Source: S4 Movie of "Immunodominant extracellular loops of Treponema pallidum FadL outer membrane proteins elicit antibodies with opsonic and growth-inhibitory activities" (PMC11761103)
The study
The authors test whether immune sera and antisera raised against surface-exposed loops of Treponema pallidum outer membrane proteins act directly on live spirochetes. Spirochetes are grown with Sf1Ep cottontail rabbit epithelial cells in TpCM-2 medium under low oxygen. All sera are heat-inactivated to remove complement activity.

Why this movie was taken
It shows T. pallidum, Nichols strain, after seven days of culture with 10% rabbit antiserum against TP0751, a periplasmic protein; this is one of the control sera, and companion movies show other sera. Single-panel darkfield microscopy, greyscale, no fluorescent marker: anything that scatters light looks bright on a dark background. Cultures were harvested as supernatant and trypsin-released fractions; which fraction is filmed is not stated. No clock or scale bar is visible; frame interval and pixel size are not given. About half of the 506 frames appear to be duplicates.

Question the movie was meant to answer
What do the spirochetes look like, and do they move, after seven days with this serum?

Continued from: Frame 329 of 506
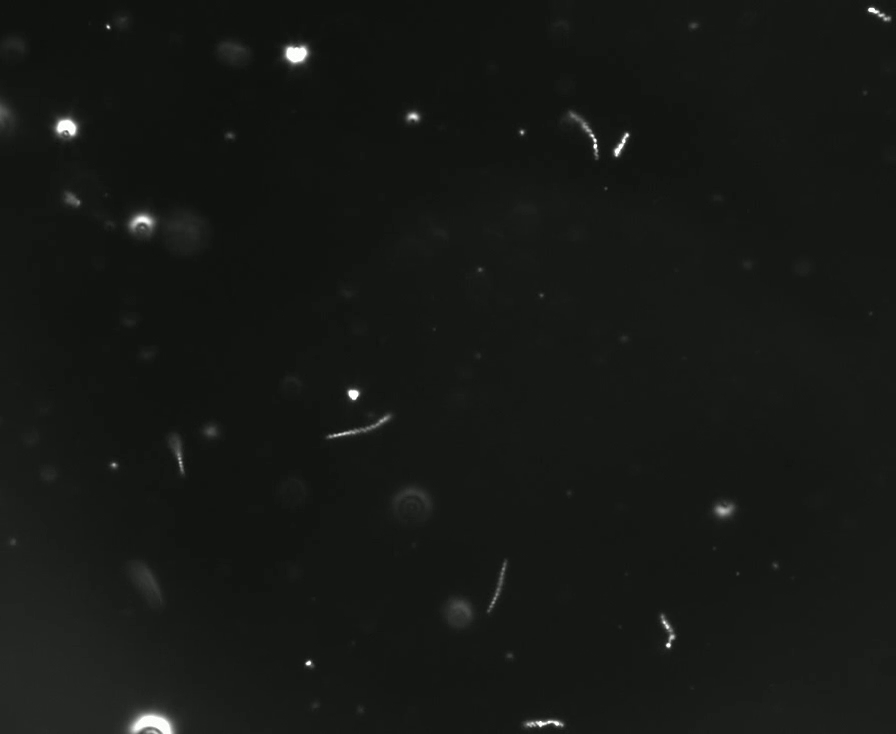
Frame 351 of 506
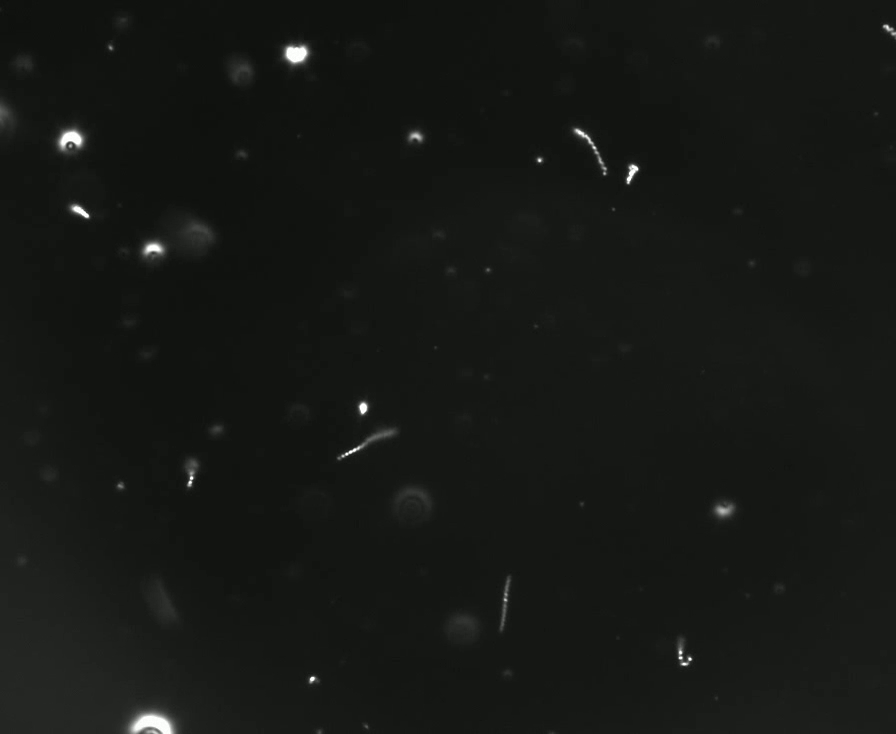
The treponemes keep flexing, and the beating cell (the formerly S-shaped one) now shows that its bends extend in depth. It goes from a sag to a weak arch, sags, arches more strongly, sags again and then forms a shallow S, one cycle about every nine frames and so faster than before. As it arches, one end blurs while the other half stays beaded. A bend carried around the long axis, by rotating periplasmic flagella or by rolling of the whole curved body, would explain these alternating curves better than bending in one plane.

The far beaded cell goes from a kink to a hook, closes into a C, opens and hooks again. The middle cell reverses its bend two or three times over a sharply beaded helix, while the opposite-side cell shortens, probably by tilting. A blurred scrap near the field's edge sharpens into a short rod that changes angle, so it may be another tilted treponeme. The deeper strand drifts out of view.

The beating cell again lags its neighbouring particle by about a third. The offset is at least as large across the body as along it, which suggests slower fluid at its depth more than thrust; swimming remains undemonstrated.

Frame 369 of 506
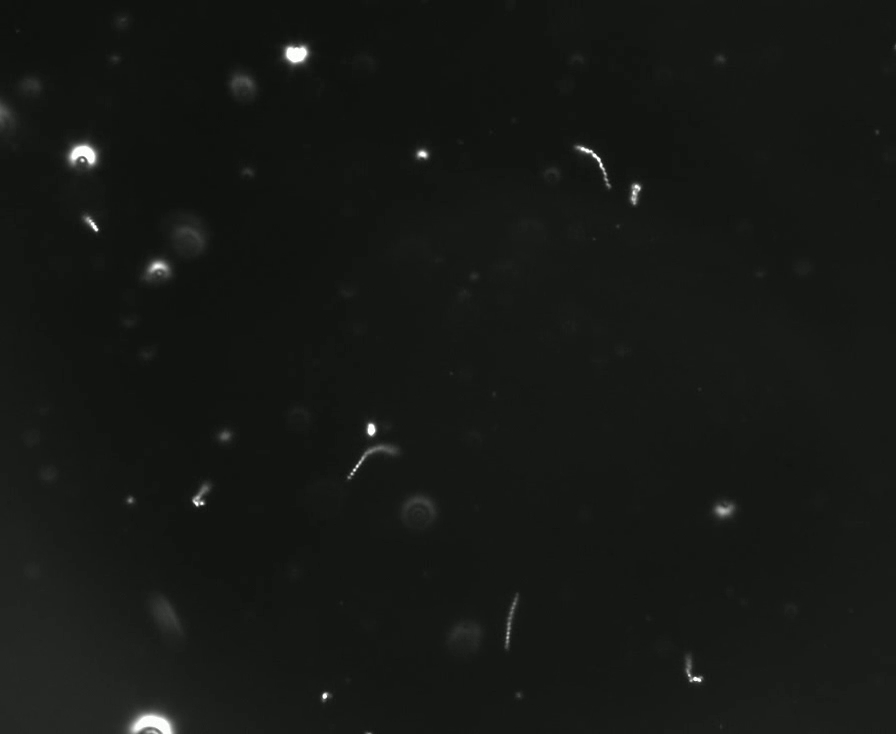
The scrap near the field's edge is now better identified as a treponeme: its blurred rod resolves into evenly spaced beads, as a tilted helix should when more of it enters focus. Some compact scatterers are therefore probably cells, though the ringed bodies show no helical structure.

Bending remains reversible and unsynchronised, as expected from flagellar motors working separately in each cell. The beating cell passes from a shallow S to straight, sags slightly, returns to a shallow S, then bends into a pronounced arch that persists. Its lower arm stays beaded while the other blurs, again suggesting a bend in depth over an intact helix. The far beaded cell hooks, opens almost straight and hooks again. The curved newcomer bends more strongly toward one end, while the middle cell keeps reversing its bend.

The particle beside the beating cell slowly closes on it, since the cell drifts a little less far; unequal depth would explain this, so sustained flexing still produces no demonstrable swimming.

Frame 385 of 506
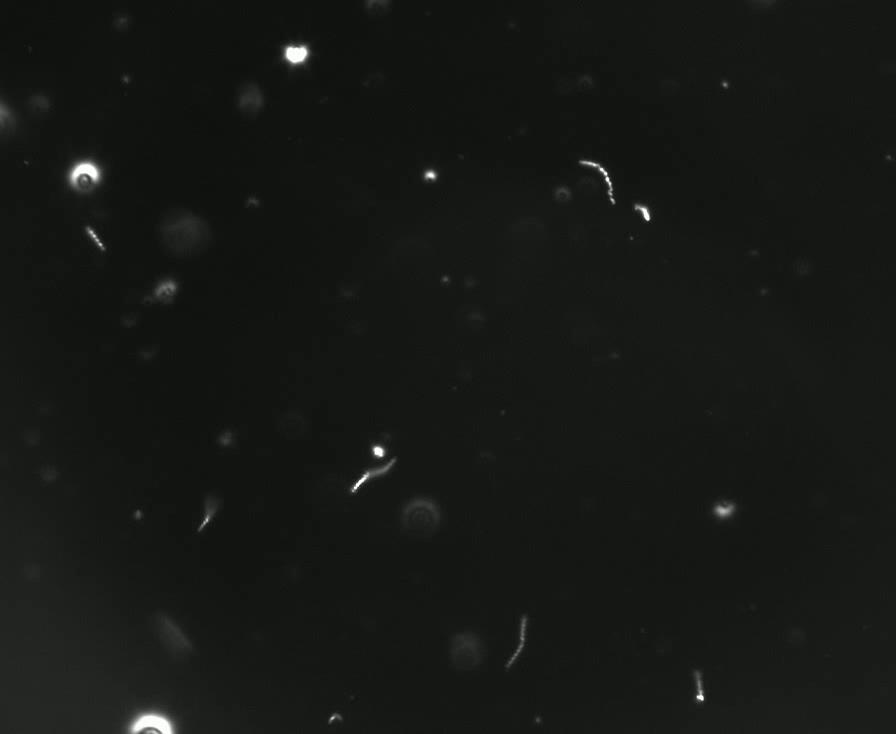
The beating treponeme now seems to bend mainly in one half, while the other stays a stiff, evenly beaded helix. Its persistent arch shrinks, the bent arm briefly looks short with a bright end, then swings to the opposite side, leaving a sag and finally a shallow S. That foreshortening suggests the arm passed through depth, so it probably swept around the body's axis instead of flipping in one plane. From other work, flagella arise near both poles and can load each end separately; rolling of the whole cell remains possible.

The far beaded cell opens its hook, curls again and straightens, while the middle cell kinks alternately to either side about every six frames. The opposite-side cell unfolds, then one end fans into blur, probably through tilt or rapid sweeping. The curved newcomer mostly holds its shape, and the former scrap lengthens into a clearer beaded rod.

Cells and free particles share the drift, with unequal rates probably reflecting depth; swimming remains undemonstrated.

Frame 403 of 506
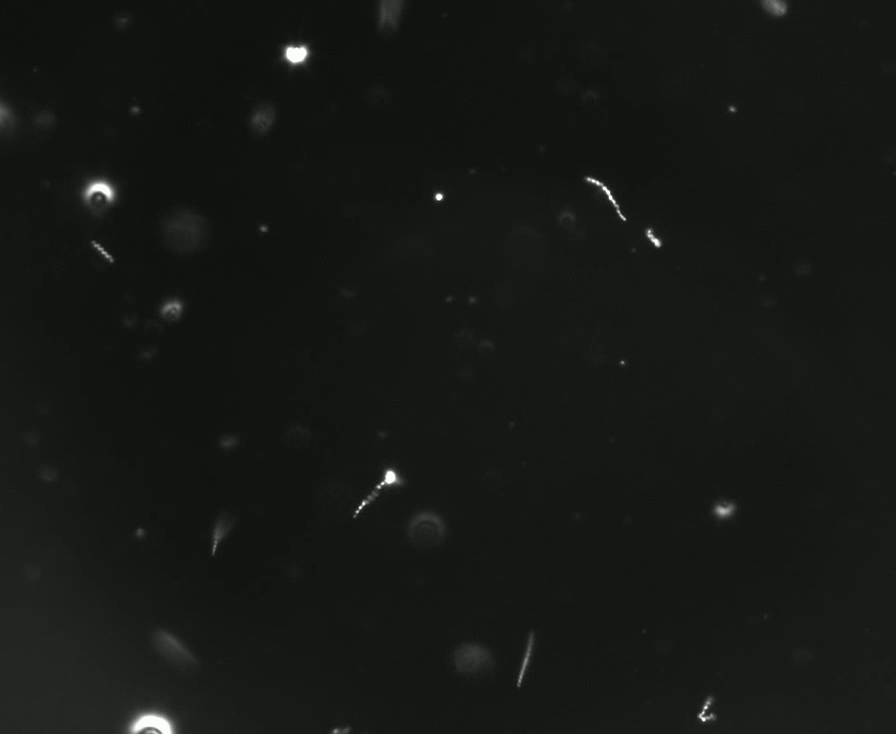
The beating treponeme keeps bending mainly in one half, with torque still redistributing along an intact helix. It kinks into an arch as the blurred arm drops, straightens, sags as the arm lifts again, passes through an S, sags once more and ends almost straight. Its free arm meets the bright particle that has travelled beside it, and the two finish overlapping. This may be contact or adhesion, but two objects at different depths would look the same, and bending continued after the overlap began.

The far beaded cell curls, partly opens, then folds into a V, while the middle cell keeps kinking alternately to either side, then nearly straightens as the interval ends. The curved newcomer holds its arch until late, then relaxes toward a shallow S. The opposite-side cell keeps its fanned end throughout, which favours a stable tilt through the focal plane, though rapid sweeping is not excluded.

Cells and free particles still share the drift, so flexing yields no demonstrable swimming.

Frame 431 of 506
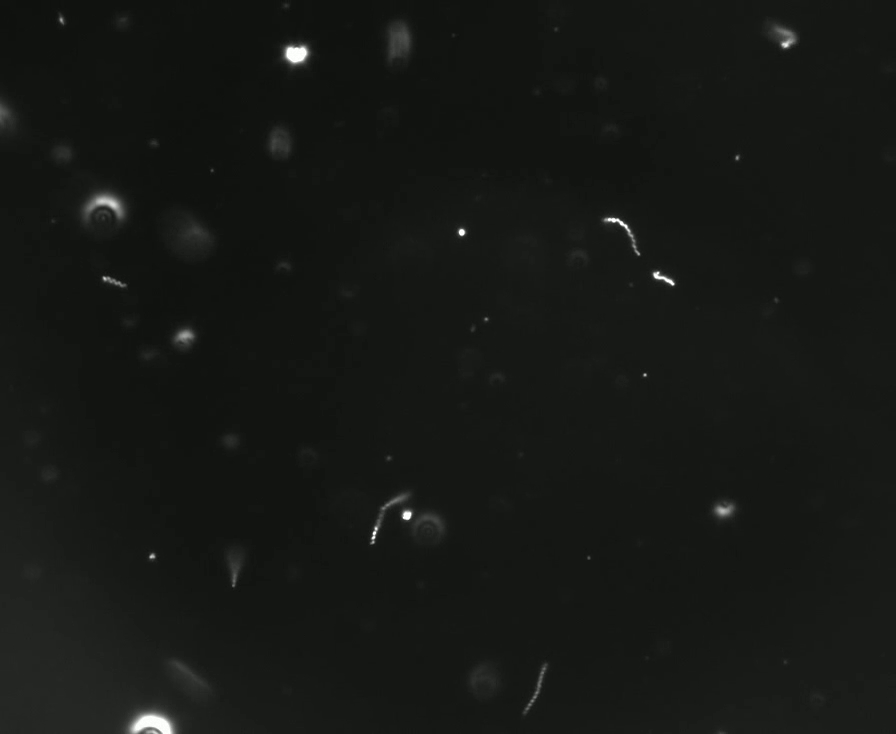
The beating treponeme frees itself from the bright particle, so the earlier overlap was not firm adhesion. The particle crosses the blurred arm, then a gap opens as it drifts ahead; brief contact or passage at another depth would both fit. Meanwhile the cell reverses its bend several times within a few frames each, forms an S, arches, sags, then folds its blurred arm into a sharp arch while the other half stays beaded, so torque still loads mainly one half of an intact helix.

The middle cell alternates its bend, then lies nearly straight for about 15 frames before kinking again at the end; its motors may have paused or its load balanced out. The former scrap, now clearly helical, swings from steep to nearly level with little bending; it may be rotating as a stiff rod or merely being turned by flow. The curved newcomer arches strongly again, and its companion bends too, confirming that short cell's flexibility. The far beaded cell drifts out of view.

The beating cell lags behind the particle, but other free particles differ as much, so swimming remains undemonstrated.

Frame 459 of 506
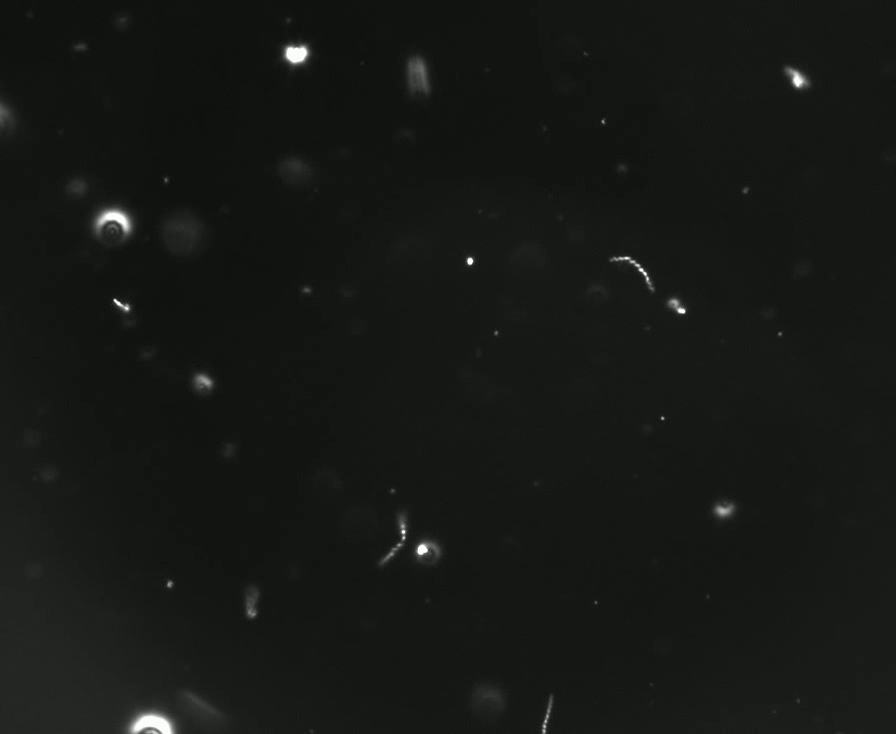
The beating treponeme again switches the direction of its bend, so its periplasmic flagella are probably still delivering torque late in the movie. Its arch flips to a sag as the blurred arm swings upright, then it nearly straightens, passes through a shallow S, arches once more, folds sharply the other way near its middle and relaxes to an open bend. The blurred arm briefly foreshortens to a bright stub, then shows beads, so the bend again runs through depth over an intact helix.

The middle cell has resumed its full beat, kinking alternately to either side about every six frames over evenly spaced turns, before it drifts partly out of view; its quiet spell was therefore reversible. The former scrap loses its crisp zigzag and shortens into a bright rod with one end hooked, while the newcomer's companion contracts to a pair of bright spots; both are probably tilting. The newcomer relaxes its arch, then tightens it.

The opposite-side cell's fan, earlier read as a stable tilt, closes into a short, hazy body, so its tilt evidently changes. Cells and free particles still share the drift, without demonstrable swimming.

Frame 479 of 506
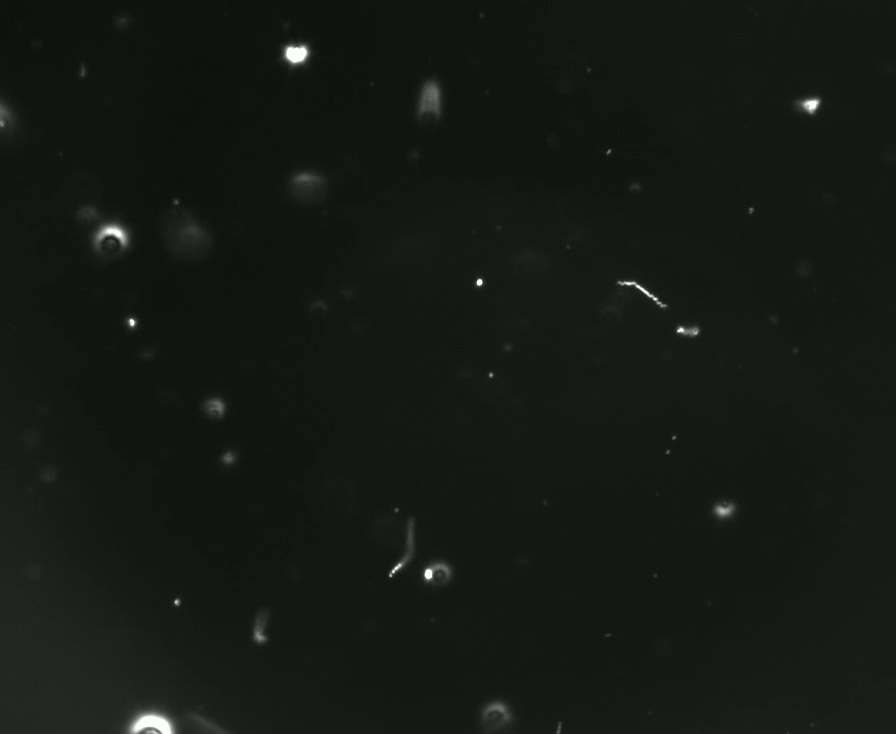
The treponemes are still bending and recovering late in the movie, so flagellar torque probably persists after seven days in this control serum. The curved newcomer loses its arch, lies almost straight, then rebends as a kink close to one end. Because the bend disappears and returns in a different place, it fits torque redistributing along an elastic cylinder better than a fixed curve rolling over.

The beating cell does not reverse this time: its fold sharpens, opens into a smooth curve, then kinks again in the same direction. More of its body blurs while the far tip stays beaded, so the cell is probably tilting as it bends.

The former scrap shrinks to a bright point while the newcomer's companion lengthens into a beaded rod. These opposite changes favour separate tilts over a shared focus shift, and show that an end-on treponeme can pass for debris. Cells and free particles still share the drift; swimming remains undemonstrated.

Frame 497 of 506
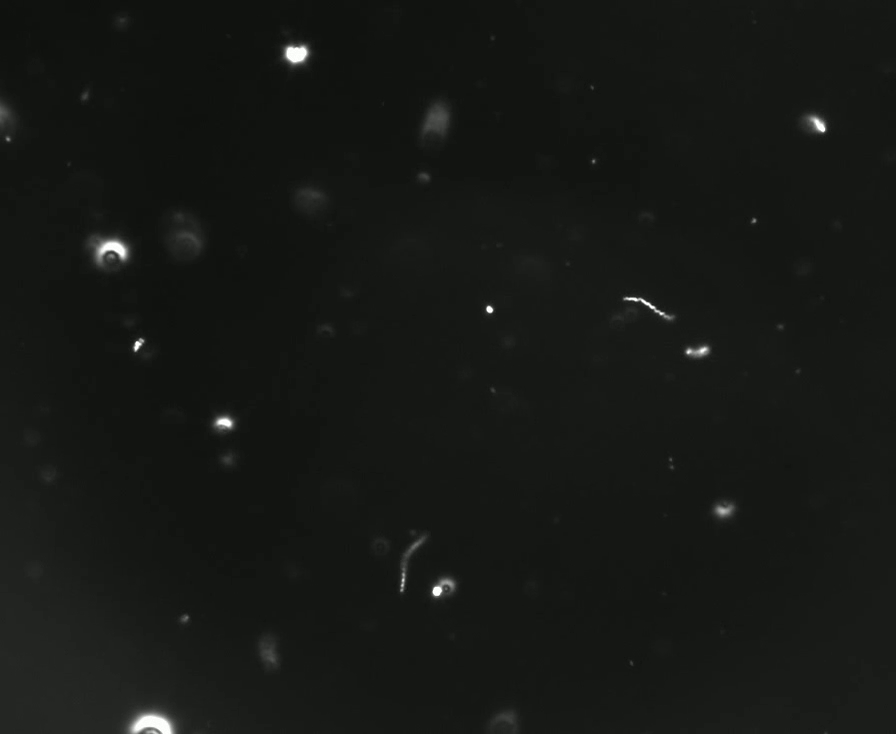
The beating treponeme reverses its bend again, so the one-directional fold of the last interval was a pause in reversal, not a fixed deformation. Its fold opens into a smooth curve, tightens to a sharp kink with the same sense, then quickly gives way to a nearly straight form and ends bent the opposite way. Load that builds and releases on an elastic cylinder fits flagella still turning in the periplasm, though rolling may contribute. Beads remain clear in one arm, so the helix there looks intact.

The newcomer keeps its kink for most of the interval, then relaxes toward a shallow S, on its own schedule. The former scrap stays a bright point for most of the interval, then begins to lengthen again, so this known helix is turning back from end-on. Its point-like phase lasted about 20 frames, long enough to be taken for debris.

The beating cell, the newcomer and free particles share the drift at somewhat different rates. Near the movie's end, this control culture therefore shows flexing cells without demonstrable swimming.

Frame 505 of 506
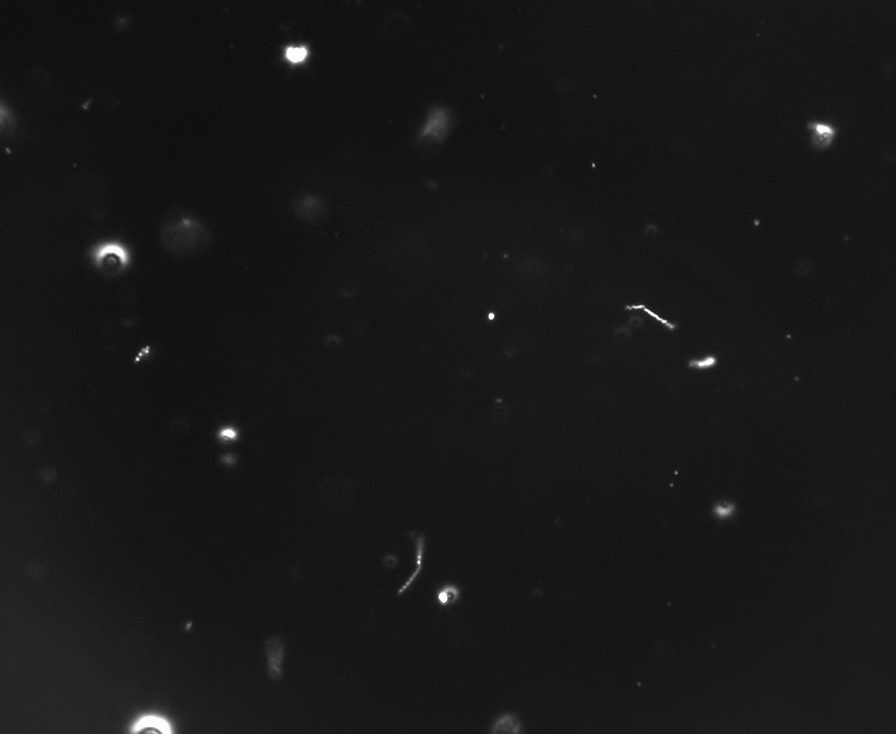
The beating treponeme reverses its bend once more, so flagellar torque probably persists to the movie's end, after seven days in this control serum. It opens quickly to nearly straight, bows slightly the other way, then builds a sharper kink near its middle. Its lower arm stays evenly beaded, with a bright bead at the kink, as expected if the helix is intact and bends partly through depth; rolling may contribute.

Meanwhile the newcomer goes from a shallow S to a sharp kink near one end, on its own schedule. The former scrap opens from its compact form into evenly spaced beads at a new angle, so its helix survived the end-on phase unchanged.

The newcomer drifts with free particles, and the beating cell's small lag is not distinguishable from its change of shape. Overall, the movie shows separate, helical cells that flex vigorously without demonstrable swimming. This fits periplasmic TP0751 being inaccessible to antibody, but cannot prove it or measure growth.

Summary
*Treponema pallidum* bends itself with flagella enclosed in its periplasm. In other work, motors near both poles turn these filaments against an elastic cell cylinder. With no clock shown, times are frame numbers. At frame 1, separate cells already show regular helical turns. From the first frames they flex: a middle cell alternates sag and arch about every six to eight frames for most of the movie, with a quiet spell around frames 414–429, and by frame 69 at least four bodies bend on separate schedules. Another cell first kinks irregularly, makes large, slow bends around frames 157–210 (about 32 frames per cycle), then shallower ones about every 14 frames until about frame 300 and faster after that. From about frame 385 it bends mainly in one half while the other stays evenly beaded. A deeper cell undoes a fold held for about 20 frames (202–221), so its cylinder was not permanently kinked. Reversals continue to frame 505. The bends are probably driven by flagellar torque, although rolling of curved bodies may contribute. Cells and free particles drift the same way at somewhat different rates, so directed swimming is not demonstrated. Several compact bodies open into beaded helices, showing that they were tilted treponemes.

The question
After seven days with TP0751 antiserum, the spirochetes in this field are separate, slender cells with regular helical turns (frames 1, 181, 403), without obvious clumping, lasting blebs or gross envelope loss. They do move: bends reverse and relax through the whole movie (frames 1–31, 181, 215–330, 505), in ways passive drift does not explain. Swimming from place to place is not shown. Companion movies give a rough comparison. Cells in normal serum flex in a similar way, whereas the few cells left in view after serum from infected rabbits, or after antiserum to an exposed BamA loop, drift and turn as almost rigid rods; their bend changed roughly 4 to 12 times less from frame to frame than in three cells measured here. The result fits antibody failing to reach a periplasmic protein, and later work found no effect of TP0751 antiserum on growth or metabolic activity (PMC12808356). This movie alone cannot show growth, viability of every cell or fine membrane damage, and with one field per serum the comparison is only suggestive.

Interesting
1. Each cell keeps its own rhythm, and one changes its cycle from about 32 to about 14 frames while its bends become shallower (frames 157–250). Later it bends mainly in one half (frames 385–459). Its polar motors may change speed or load the two ends separately. Fairly sure of the cycle change, unsure of the cause, since rolling and tilt contribute. Test: three-dimensional high-speed imaging with a known frame rate, and cryo-electron tomography of flagella at both poles.

2. Cells flex strongly without demonstrable headway. Both motors turning in the same sense, as in flexing *Borrelia* (PMC5318424), or thin liquid (PMC7225975) could explain this. Fairly sure of the lack of clear headway, unsure which explanation holds. Test: track cells against beads at the same depth, with and without methylcellulose, under low oxygen and alongside normal-serum controls.

3. Compact scatterers resolve into beaded helices, and a known helix can become a point and reopen (companion, frames 255–329; former scrap, a point around frames 476–496, beaded again by 505). Single darkfield frames may therefore miss end-on cells. Fairly sure for these objects; the size of the undercount is unknown. Test: compare single-frame counts with focus stacks and treponeme-specific labelling.

